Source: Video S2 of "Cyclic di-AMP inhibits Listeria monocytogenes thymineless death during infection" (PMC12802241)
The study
The authors use a thymidylate synthase deletion mutant (ΔthyA), which needs thymidine from outside, and alter its cyclic di-AMP level to test what this nucleotide does when thymidine is lacking, in culture and during infection.

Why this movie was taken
It is one of a pair of live recordings. This one shows ΔthyA::pdeA, that is, ΔthyA overexpressing the phosphodiesterase PdeA, which degrades cyclic di-AMP and so lowers its level; the companion movie shows ΔthyA alone. The bacteria lie on an LB agarose pad without thymidine, with propidium iodide present throughout. Each frame is a single panel combining phase contrast (grey, the bacterial cells) with red fluorescence (propidium iodide, which enters only cells whose envelope has lost integrity). 100× oil objective. The printed clock runs from 3 h to 11 h; the frame interval is not stated and there is no scale bar.

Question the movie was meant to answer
Do cells of this strain take up propidium iodide while deprived of thymidine, and if so when and how many?

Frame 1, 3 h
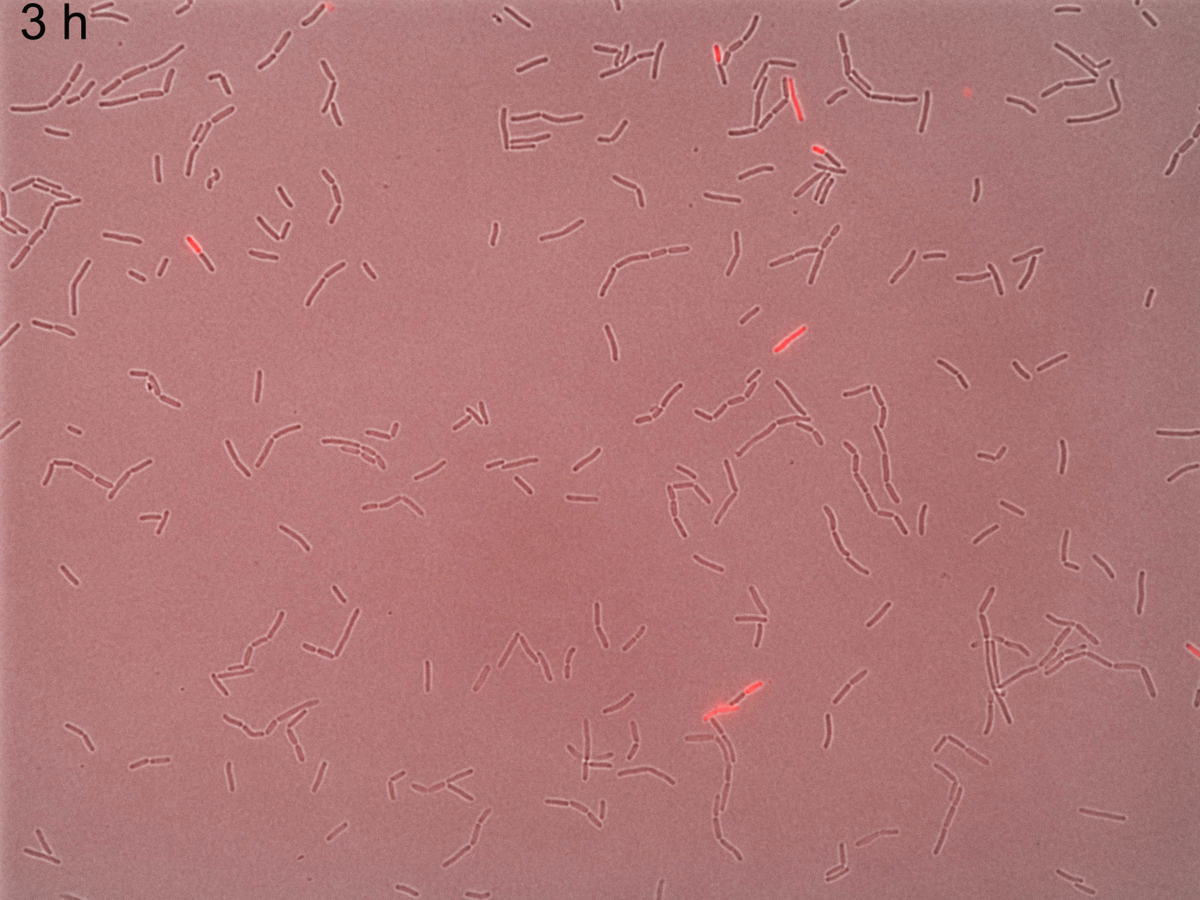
Each rod here is a Listeria cell that cannot make its own dTMP: without ThyA, which methylates dUMP, it depends on imported thymidine to replicate DNA. On this pad that supply is missing, so replication should falter while synthesis of protein, membrane and wall can continue. In E. coli such starvation kills (thymineless death), apparently through failed replication rather than unbalanced growth as such (PMC4436877, PMC4456962). The second variable is cyclic di-AMP, made by DacA and degraded by PdeA. In Listeria it inhibits the potassium transporter KtrCD and the osmolyte transporter OpuC (PMC8549634), helping match turgor to wall strength. Excess PdeA should lower it, and the movie asks whether these starved cells then keep their envelopes sealed. Propidium iodide reports failure by entering breached cells and binding nucleic acids.

At 3 h nearly all the population still excludes the dye. Cells lie singly, in pairs or in short chains of daughters still joined after division, and most remain regular, phase-dark rods without obvious swelling. Only about eight of roughly 350 are labelled. In some pairs and chains one cell is stained beside an unstained neighbour, so loss of integrity is confined to individual cells. One labelled cell has a blurred, spreading signal, probably nucleic acid leaking from a lysed cell. These few may have died before or during starvation; one frame cannot tell.

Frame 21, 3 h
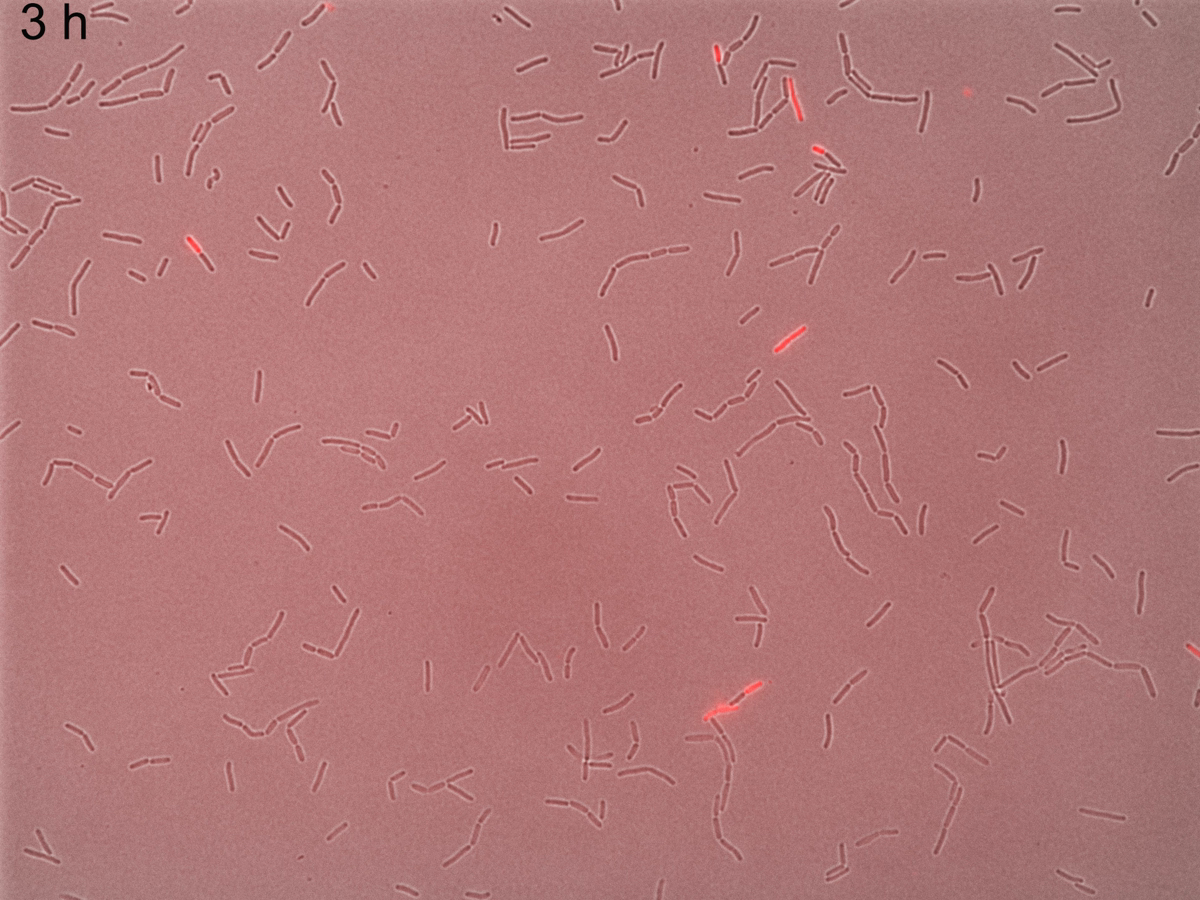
The population shows no biological change here. The same cells exclude or hold propidium iodide, no rod lengthens, divides or lyses, and even the blurred signal beside the lysed cell keeps its shape. The clock still reads 3 h, so this is probably one time point held on screen. It therefore cannot be taken as evidence that the starved cells have stopped growing or that their envelopes are stable, and the 3 h state remains the baseline for later dye entry.

One detail of that baseline matters for counting deaths. A few unstained rods, including one lying alone beside a zigzag chain, look paler in phase than their neighbours, which suggests less dense cytoplasm. They may be losing contents, or may have already lost the nucleic acid that the dye needs to bind, so propidium iodide could slightly undercount damaged cells. A small difference in focus could also explain the paleness.

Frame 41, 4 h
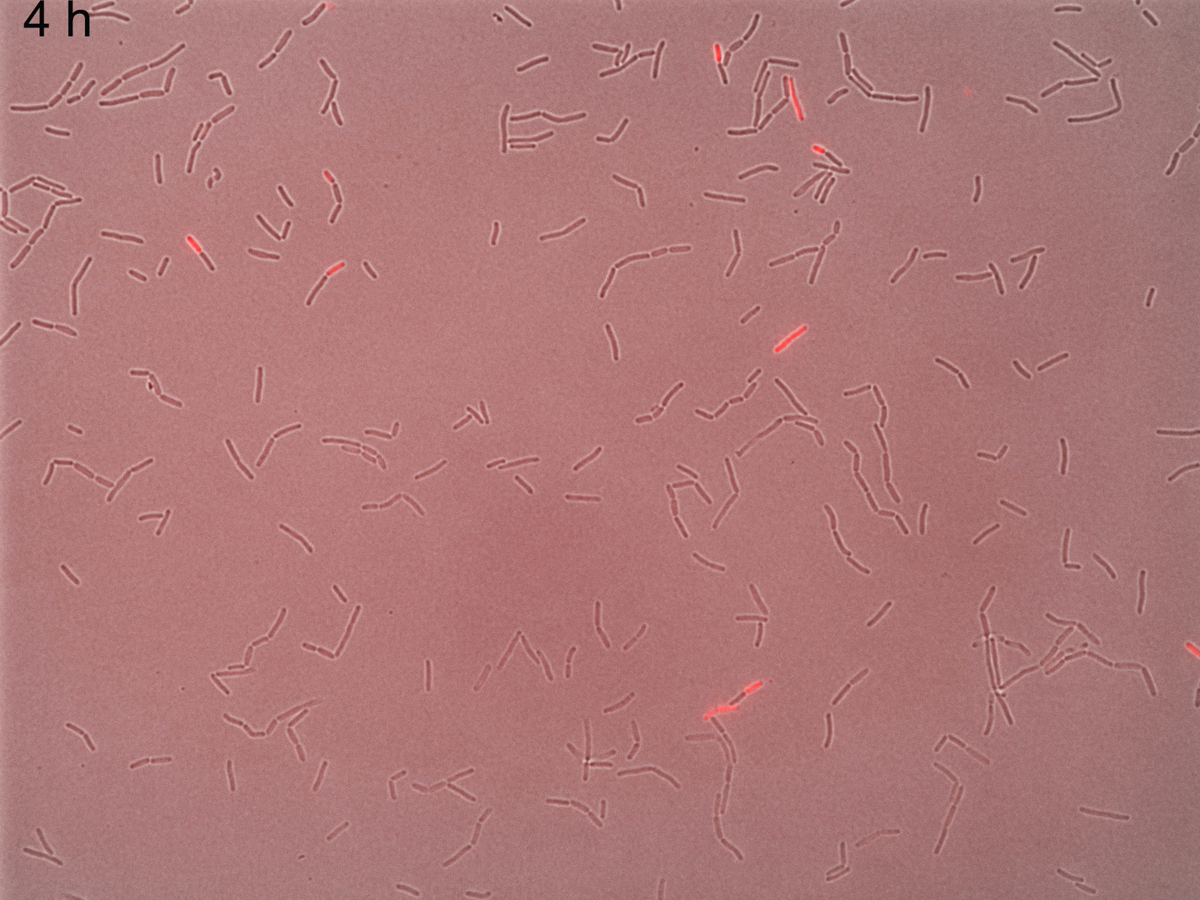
Two more starved cells have lost their envelope seal in the hour to 4 h: the end cell of a three-cell chain and one member of a nearby pair. Both excluded propidium iodide at 3 h, when they looked as phase-dark as their neighbours, so visible paling did not precede dye entry. Each has shortened by about 15% while remaining a rod. A wall stretched by turgor should recoil like this once the membrane leaks and the pressure is lost; in other bacteria the sacculus is predicted to stretch about 12% under one atmosphere (PMC3869158). The wall therefore largely held, rather than bursting in an explosive lysis. Their attached partners remain unlabelled, as expected once a completed septum has separated the two cytoplasms. A few other cells may carry a very faint signal, too weak to count.

Most of the population stays sealed, with about ten clearly labelled cells. Sealed rods have lengthened by about 2% at the median, some by up to 10%, without clear new divisions. They probably still make some wall and membrane while DNA synthesis is limited, although replication is not visible here. So far dye entry is sporadic.

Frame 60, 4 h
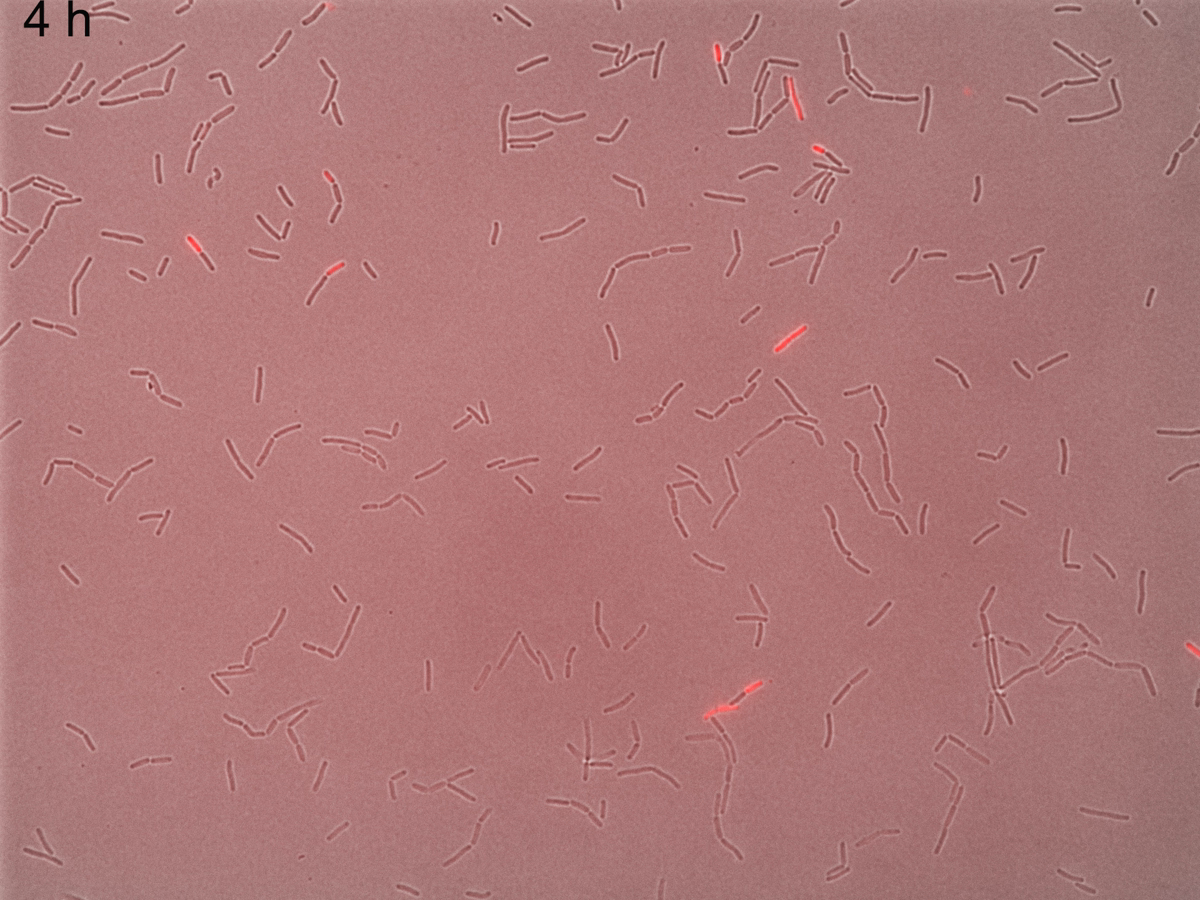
The starved population shows no biological change here. The same ten or so cells hold propidium iodide, their attached partners still exclude it, and no rod lengthens, divides or lyses. As with the repeated 3 h frame, the clock still reads 4 h and even the diffuse signal around the lysed cell is unaltered, so this is probably the same time point held on screen. It says nothing about whether growth or envelope failure has paused.

If the recording really samples the cells about once an hour, each cell's loss of integrity can be dated only to within that hour. A brief swelling or paling just before dye entry could therefore have been missed in the two cells that became labelled between 3 h and 4 h. My earlier point that paling did not precede dye entry holds only for the 3 h time point, not for the minutes before the membrane failed.

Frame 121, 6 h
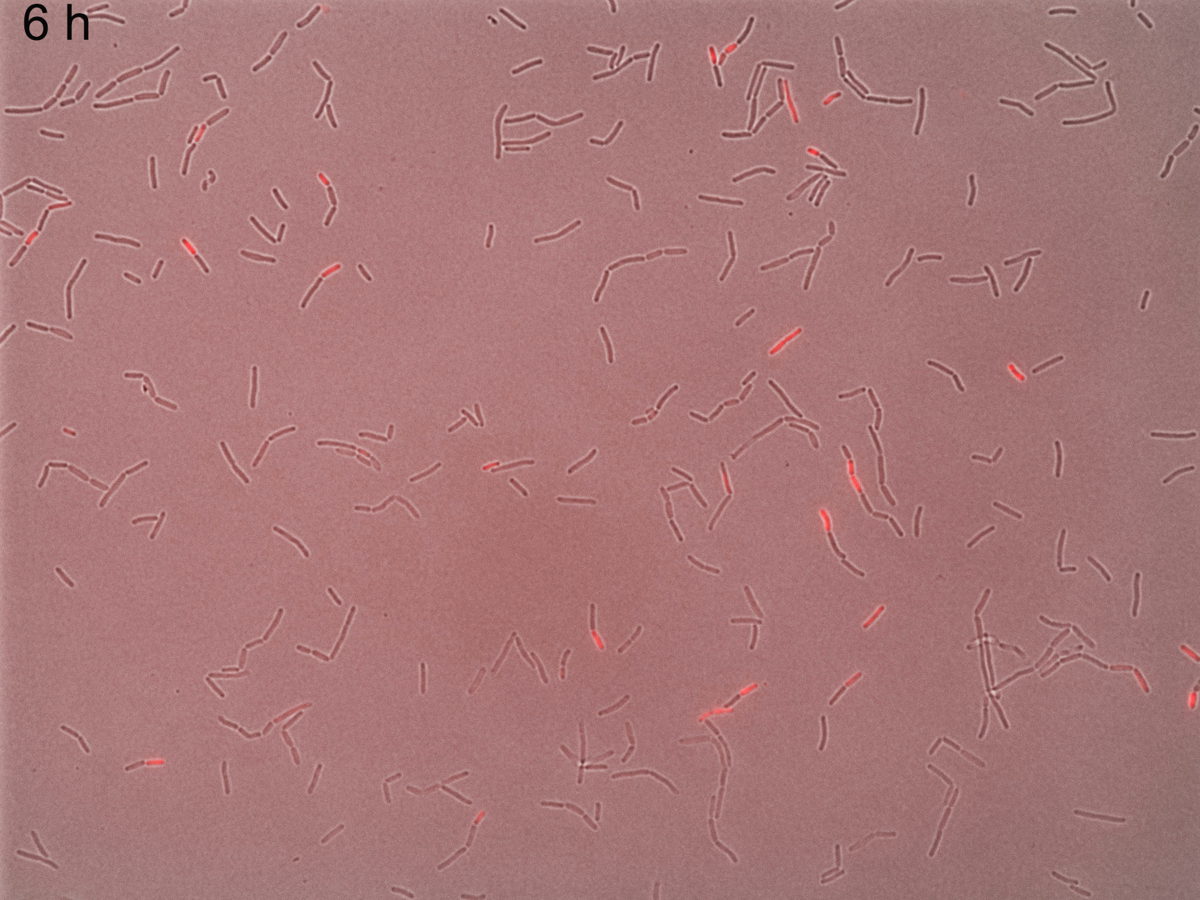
Starved cells are now losing envelope integrity faster: two became labelled between 3 and 4 h, about a dozen by 5 h and six to ten more by 6 h, bringing the total to roughly 30 of about 350. A delay followed by faster loss fits known thymineless death, in which stalled forks and DNA damage build up before cells fail, though neither is visible here. Yet at the same clock the companion ΔthyA population has only one clearly labelled cell in about 300, so starvation alone does not bring failure this early; low cyclic di-AMP probably does.

Cells labelled since 4 h have typically shortened by 10 to 17% as they took up dye, while sealed neighbours are about 3% longer than at 3 h and do not divide. Unchecked elongation is therefore not what breaks them. The recoil indicates that they were under turgor until the membrane leaked and that the wall then held. Excess turgor from unrestrained potassium and osmolyte uptake could explain it, but ion levels are not measured.

Failure mostly strikes single cells. In one chain, however, two adjacent cells became labelled within the same hour, and at another chain's end a labelled cell's neighbour followed faintly an hour later. Sisters may share similar damage, or their septa may be incomplete.

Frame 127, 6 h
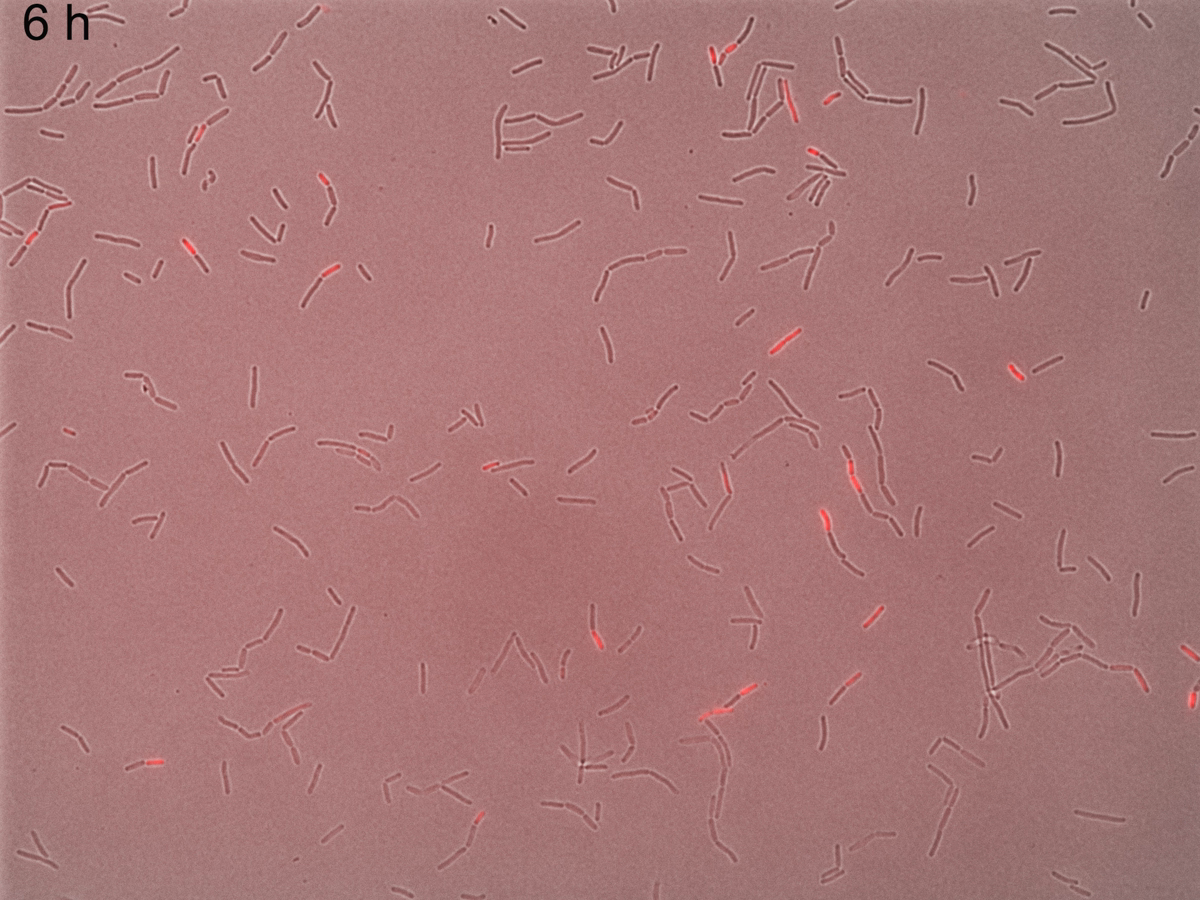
The starved population shows no biological change here: the same roughly 30 cells hold propidium iodide, the rest still exclude it, and no rod lengthens, divides or lyses. The clock still reads 6 h, so this is probably the same time point held on screen, and it does not mean that the faster loss of integrity has paused.

The labelled cells differ widely in how much dye they hold. Some are bright along the whole rod, while others, including the long end cell of one branched chain, are only faintly stained. Faint cells may have become leaky recently and still be filling, may have only small membrane defects, or may have already lost nucleic acid. Cells starved of thymidine may also contain different amounts of DNA, although the dye binds RNA too. Later time points can help separate these: a filling cell should brighten, whereas one losing nucleic acid should fade.

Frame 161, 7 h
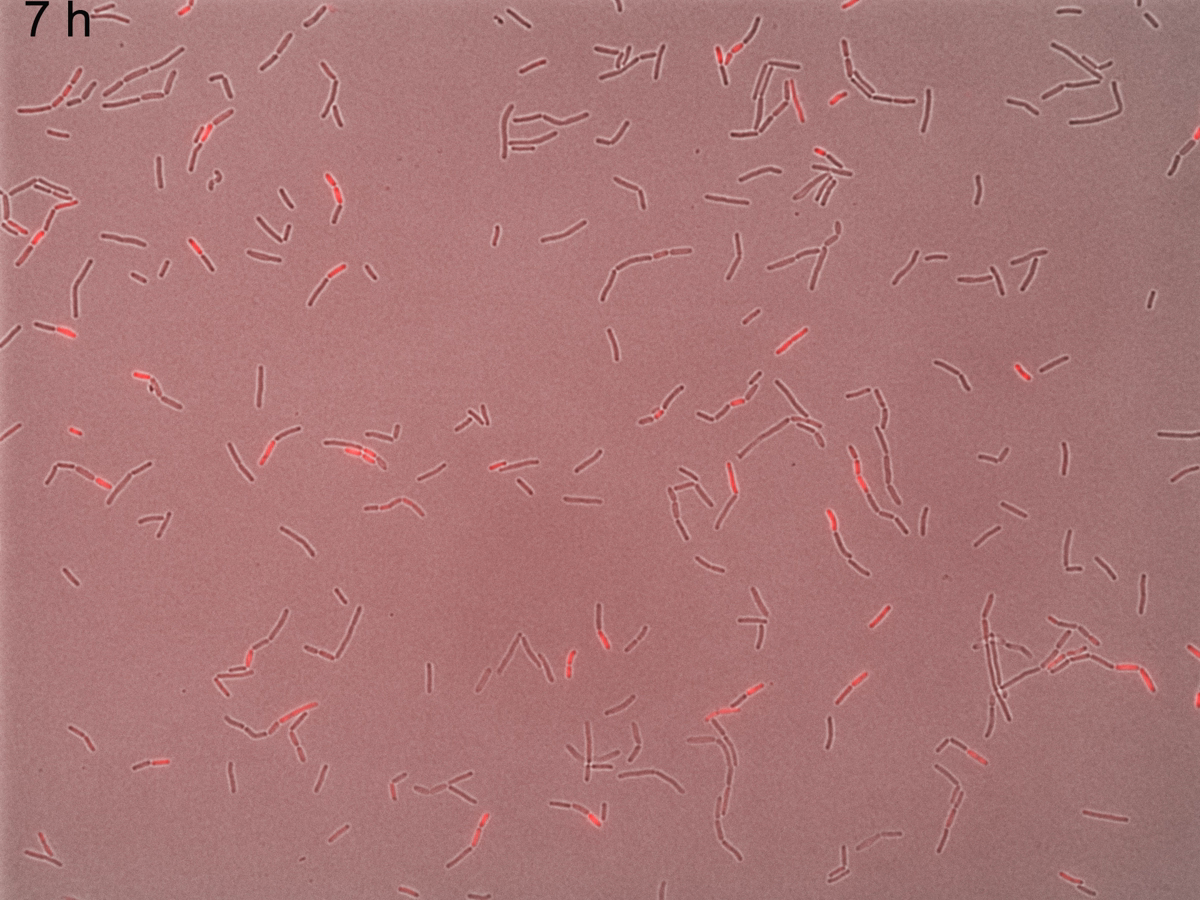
Envelope failure accelerates sharply: roughly 40 more starved cells take up propidium iodide in this hour, bringing the total to about 70, a fifth of the population. Newly labelled cells have shortened by about 11% since 6 h but remain intact rods, so the wall recoils as turgor is lost and still holds the cell together.

The cells not yet labelled are changing too. Until now most had kept or slightly gained length, but about two in five have lost more than 5% this hour, although they still exclude the dye. They have probably begun to leak water and small solutes before the membrane admits propidium iodide. Uneven focus is an unlikely cause, because other sealed rods keep their length.

Several newly labelled cells were already pale at 6 h, including one member of a pair and two in a small cluster, and pale cells failed more often than their neighbours. They probably lost cytoplasmic density first, so my 4 h suggestion that paling does not precede dye entry is not general. Other cells were still dark an hour before labelling. All the faint cells followed from 6 h, including a lone short rod, have brightened, which favours gradual filling. In a few chains the next cell along has now failed, though many attached partners stay sealed.

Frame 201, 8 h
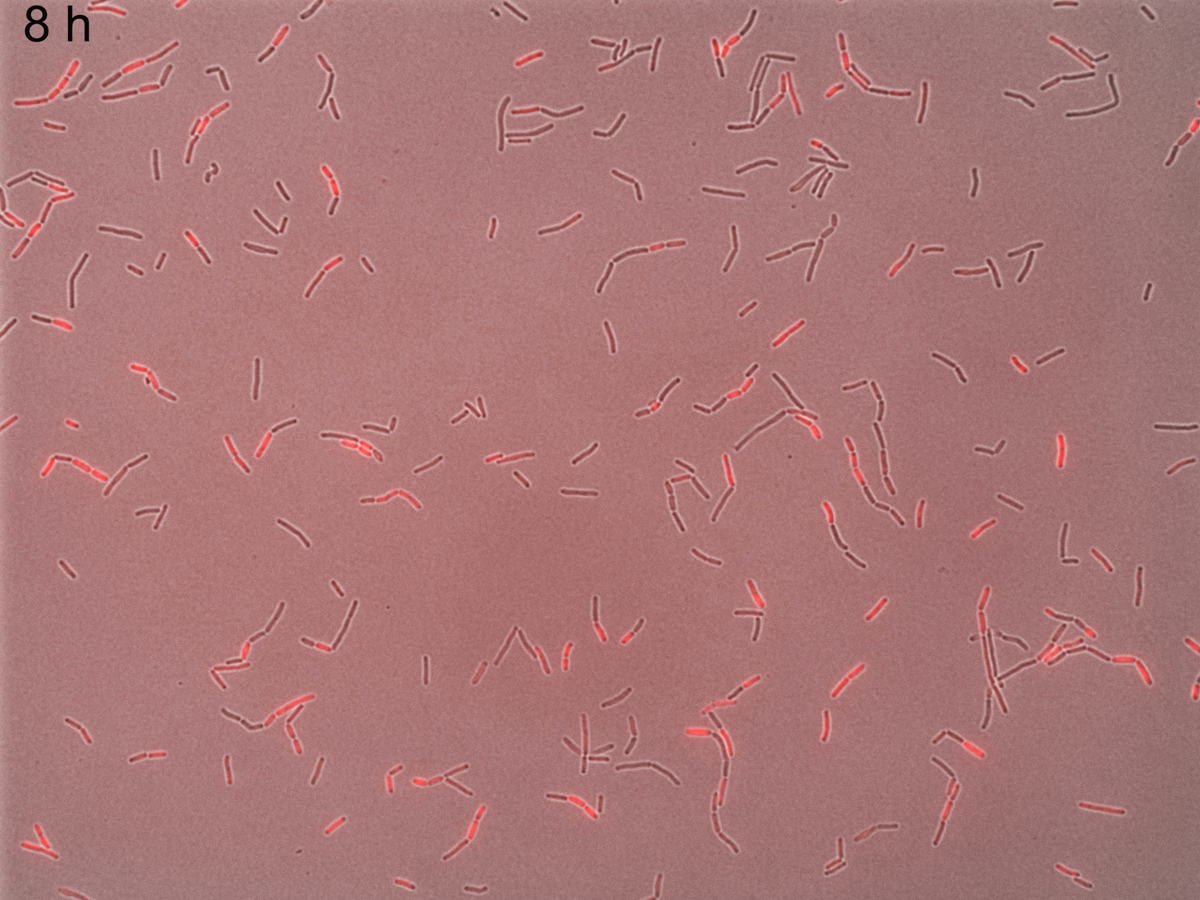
Loss of envelope integrity is now spreading through the starved population: propidium iodide-positive cells more than double within the hour, to about 170 (130 to 200 depending on how faint a cell is counted), so roughly half are now breached. In ΔthyA alone at this clock only about four of some 300 are labelled, so the wave fits an effect of lowered cyclic di-AMP rather than starvation by itself, though each strain is shown in only one field.

Contraction at 7 h foretold failure. Of the rods that were still dark to the dye but had shortened by more than 5%, about 40% are labelled now, against 15% of those that had kept their length. Loss of turgor therefore often comes first, with a hole large enough for the dye following within an hour or so. Newly stained cells remain intact rods, and no cell divides.

In one chain, staining has extended from a single cell to a run of adjacent cells, supporting shared history or damage among sisters. Yet lone rods also fail, including one that was dark at 7 h and is now bright along its length, so contact with a dead cell is not required. Cells faint at 7 h have nearly all brightened while long-dead ones have not, which supports gradual filling through a small leak.

